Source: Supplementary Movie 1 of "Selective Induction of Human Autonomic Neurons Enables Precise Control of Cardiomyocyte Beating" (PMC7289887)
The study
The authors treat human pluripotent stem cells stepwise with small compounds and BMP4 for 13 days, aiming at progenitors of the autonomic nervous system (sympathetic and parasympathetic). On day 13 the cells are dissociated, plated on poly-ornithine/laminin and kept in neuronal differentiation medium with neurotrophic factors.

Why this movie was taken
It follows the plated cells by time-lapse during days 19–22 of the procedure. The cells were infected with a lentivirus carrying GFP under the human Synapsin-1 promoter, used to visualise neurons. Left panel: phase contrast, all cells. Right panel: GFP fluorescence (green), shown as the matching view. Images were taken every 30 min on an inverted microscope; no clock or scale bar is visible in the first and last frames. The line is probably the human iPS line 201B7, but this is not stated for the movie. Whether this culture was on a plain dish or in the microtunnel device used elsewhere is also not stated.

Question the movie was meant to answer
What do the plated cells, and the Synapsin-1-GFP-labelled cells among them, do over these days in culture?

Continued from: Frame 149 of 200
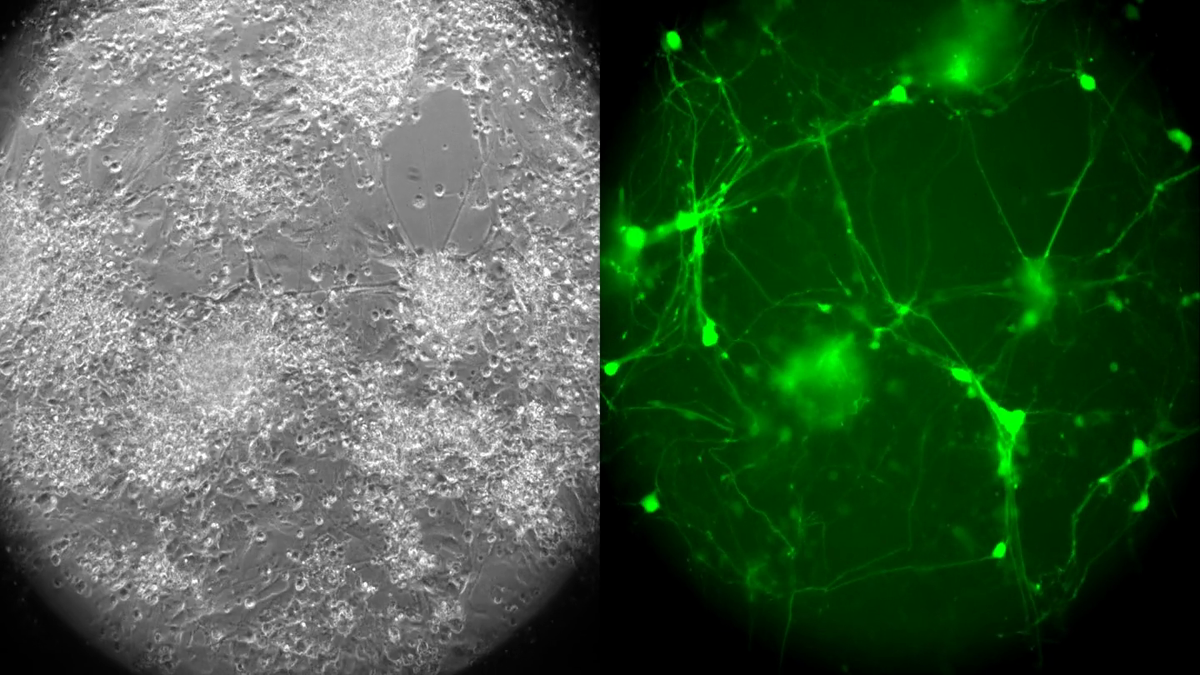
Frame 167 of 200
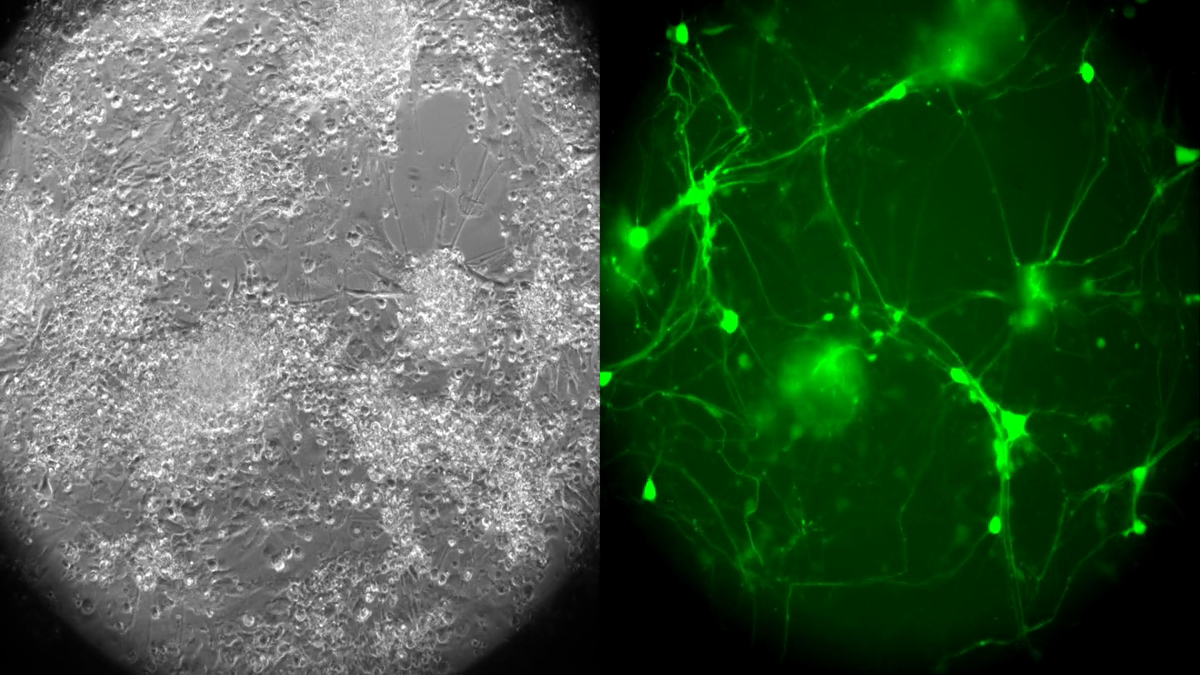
The neurons keep the main wiring but redistribute tension again, with paired neurites coming apart and side groups still exploring. Over these six hours, the hub soma first pulls toward its upper link; later both this link's hub end and the strand descending from it sag into curves. The neurite from the upper-right neuron to the right-hand mound, which I had described as taut, proves to be at least two strands. From about two hours in they part, one kinking sharply, and their fork slides down toward the mound before they lie closer together again. In cultured axons such unzippering follows a change in the balance between tension and shaft adhesion (PMC5478281), and a shifted anchor could do the same here. Short processes fan out from the mound across the clearing, some of them labelled, so outgrowth now accompanies contraction.

The lower-left neuron, compact since losing its long process, becomes drop-shaped and tapers into a stouter neurite, so retraction had not ended its capacity to grow. Swellings appear along the hub's tract, either varicosities or small somata in transit; beading can also precede axon degeneration, but the tract remains continuous. The far-right pair shifts together along its path with little change in spacing, suggesting coordinated movement or a shared pull.

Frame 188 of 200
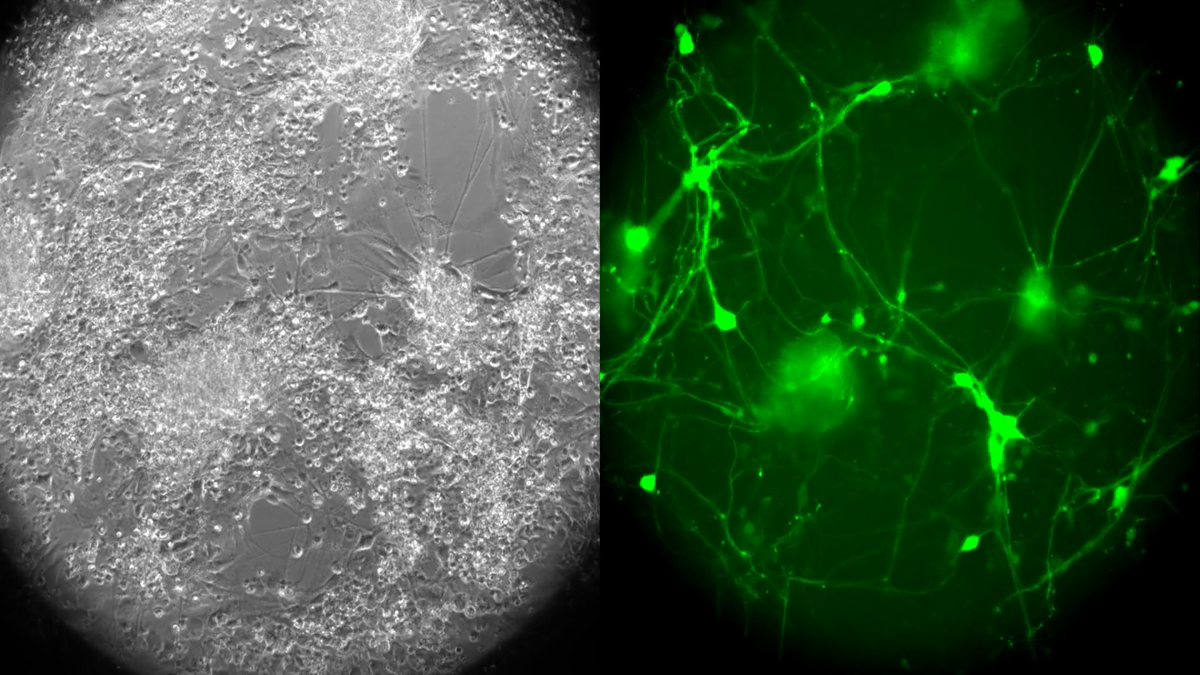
The neurons are still moving cell bodies along their neurites and off them, while one neuron is lost and the unlabelled cells open new gaps. Over these seven hours, most swellings on the hub's tract clear and the tract stays continuous, leaving a slimmer cable to the soma at its end. That favours transient varicosities or passing cells over the degeneration I had raised. The bright cluster shortens slightly and packs more continuously. The soma below it becomes spindle-shaped from about the middle of the interval and moves off the tract along its own side process, still tethered by a short neurite, so it probably migrated onto another substrate.

The strands from the upper-right neuron to the right-hand mound close up again into one nearly straight neurite, so their separation was temporary. Thicker strands converge on this mound as the clearing widens beside it. A second bare patch opens within a few hours below the central mound, crossed by fine strands, as expected if cells retract around anchored processes.

Of the far-right pair, the lower soma collapses within about an hour into dim, irregular blebs and then a shrinking remnant, which makes death likelier than movement; nearby neurites look more beaded. Its partner survives beside it. The lower-left neuron loses its taper and becomes compact again, but keeps a neurite.

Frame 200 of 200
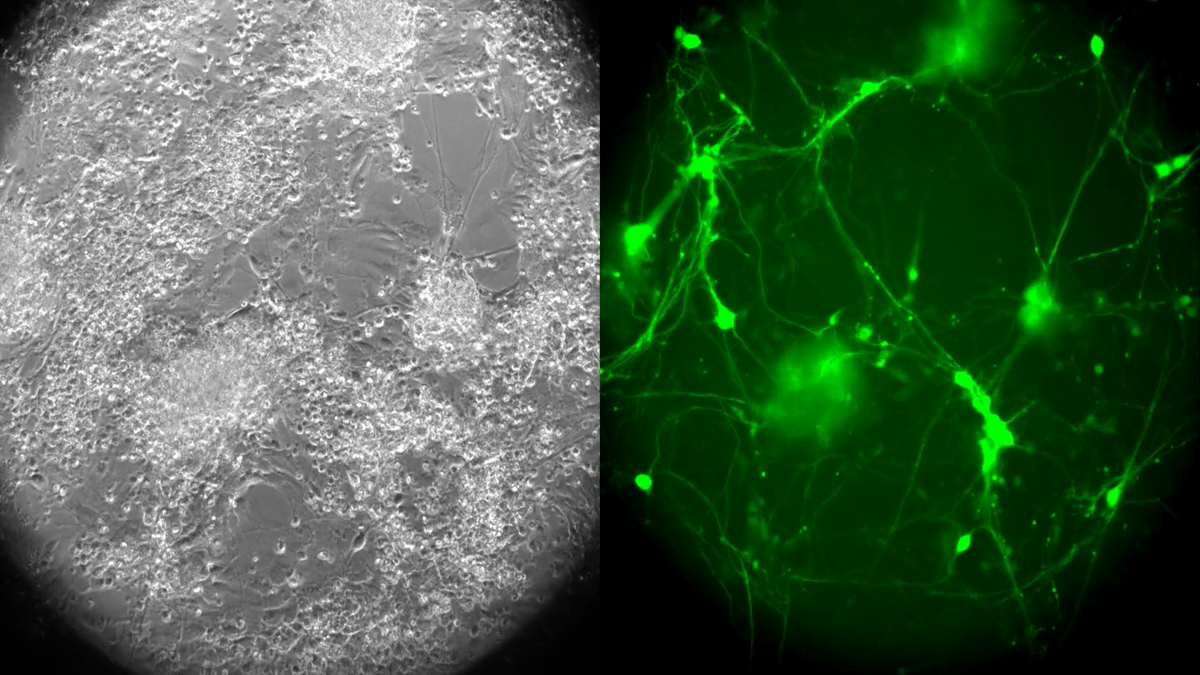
The neurons end the movie still shifting cell bodies and tension through a network that persists in outline. Over these four hours, a soma beside the tract above the central mound moves about two soma lengths away from it along its own thick process in two hours, then stays there, drawn out. This resembles nuclear translocation along a leading neurite. A second, smaller labelled body slides in along another neurite and stops just behind it, so traffic on this scaffold runs in more than one direction. The lower part of the tract, bowed before, straightens toward the bright cluster, whose somata become more distinct without the cluster lengthening. The thick process joining the left-edge soma to the hub was already in place and persists.

The right-hand mound rounds up further as most strands fanning toward the central mound fade, suggesting that anchors there released or retracted. A column of cells now rises from its top along two converging cables, which suggests that cells move along neurites at the mound's edge as well as being drawn into it. Flat cells spread into the recently opened lower patch and narrow it, though part stays open.

Across the movie, labelled neurons repeatedly remodel contacts and migrate while aggregates compact unevenly; GFP alone cannot show functional synapses or autonomic subtype.

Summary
Autonomic-lineage progenitors replated on laminin form a mixed culture in which neurons extend neurites, adhere to one another and share tension, while other cells spread or aggregate around them. About every third frame repeats the one before, so the 200 frames hold 133 time points and cover 66 h, in line with days 19–22. At the start, sparse Synapsin-1-GFP neurons already carry long processes. By about 17 h, labelled cell bodies have migrated along neurites to the hub, the hub's long link has thinned and thickened without being lost, and the bright cluster has packed and loosened. Between about 22 and 36 h, neurites from separate neurons join into thicker trunks, probably by zippering, while a few neurons round up and disappear or fragment. From about 36 to 49 h, long neurites are pulled nearly straight, some side processes are pruned or withdrawn, and bare ground widens beside the upper and right-hand mounds, while the lower-right gap fills. By 66 h the labelled network is denser, with roughly three times the detectable neurite length of the start; its main trunks persist and somata still shift along them. The right-hand mound becomes rounder and sharply bounded, with labelled neurites converging on it. Other mounds compact less, and several gaps wholly or partly refill.

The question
The movie answers this partly. It shows clearly that labelled neurons extend, bundle and retract neurites and move their somata, building a more extensive network (compare frames 1, 53, 110 and 200). It also shows plated cells rearranging into denser islands while uncovering flat cells and bare ground (frames 110, 149 and 200), although unevenly and reversibly. One labelled cell comes to lie at the right-hand mound's margin and stays there (frames 84–149); whether neurons enter the mounds more generally is unclear, because GFP there is diffuse. Occasional neuron loss is likely (frames 50–51, 68–84, 110–128 and 179–188). More visible neurites could reflect growth, rising reporter expression or both. Functional synapses, autonomic subtype and the identity of unlabelled cells cannot be read from this movie.

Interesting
Somata pack, separate and travel along established neurites. Several move a few soma lengths within hours, with pauses: one down to the hub early on, one from the hub to the central mound, and one off the tract at the end. Neurons may remain migratory after wiring begins. I am confident of the movement, not its mechanism. Nuclear labelling with myosin II or microtubule inhibition would separate active translocation from passive pulling.

Strands between the upper-right neuron and the right-hand mound straighten, come apart and close up again as that mound rounds up. Aggregate contraction may load neurites and shape ganglion-like clusters; in other cultured neurons, axon tension opposes zippering (PMC5478281), and straight bundles between clusters have been taken as a sign of pulling (PMC3222678). The changes are clear, the cause only plausible. Laser cutting and measuring recoil, or blocking N-cadherin or contractility, would test it.

Some neurons round up, fragment or bleb, sometimes within half an hour to an hour, while neighbours survive. In the far-right pair, one soma collapses beside a partner that stays intact. This could reflect competition for trophic support, poor anchorage, or viral or light stress. Death is likely for the fragmenting cells, the cause unknown. Caspase imaging across neurotrophin doses, with unilluminated and uninfected controls, would distinguish these.

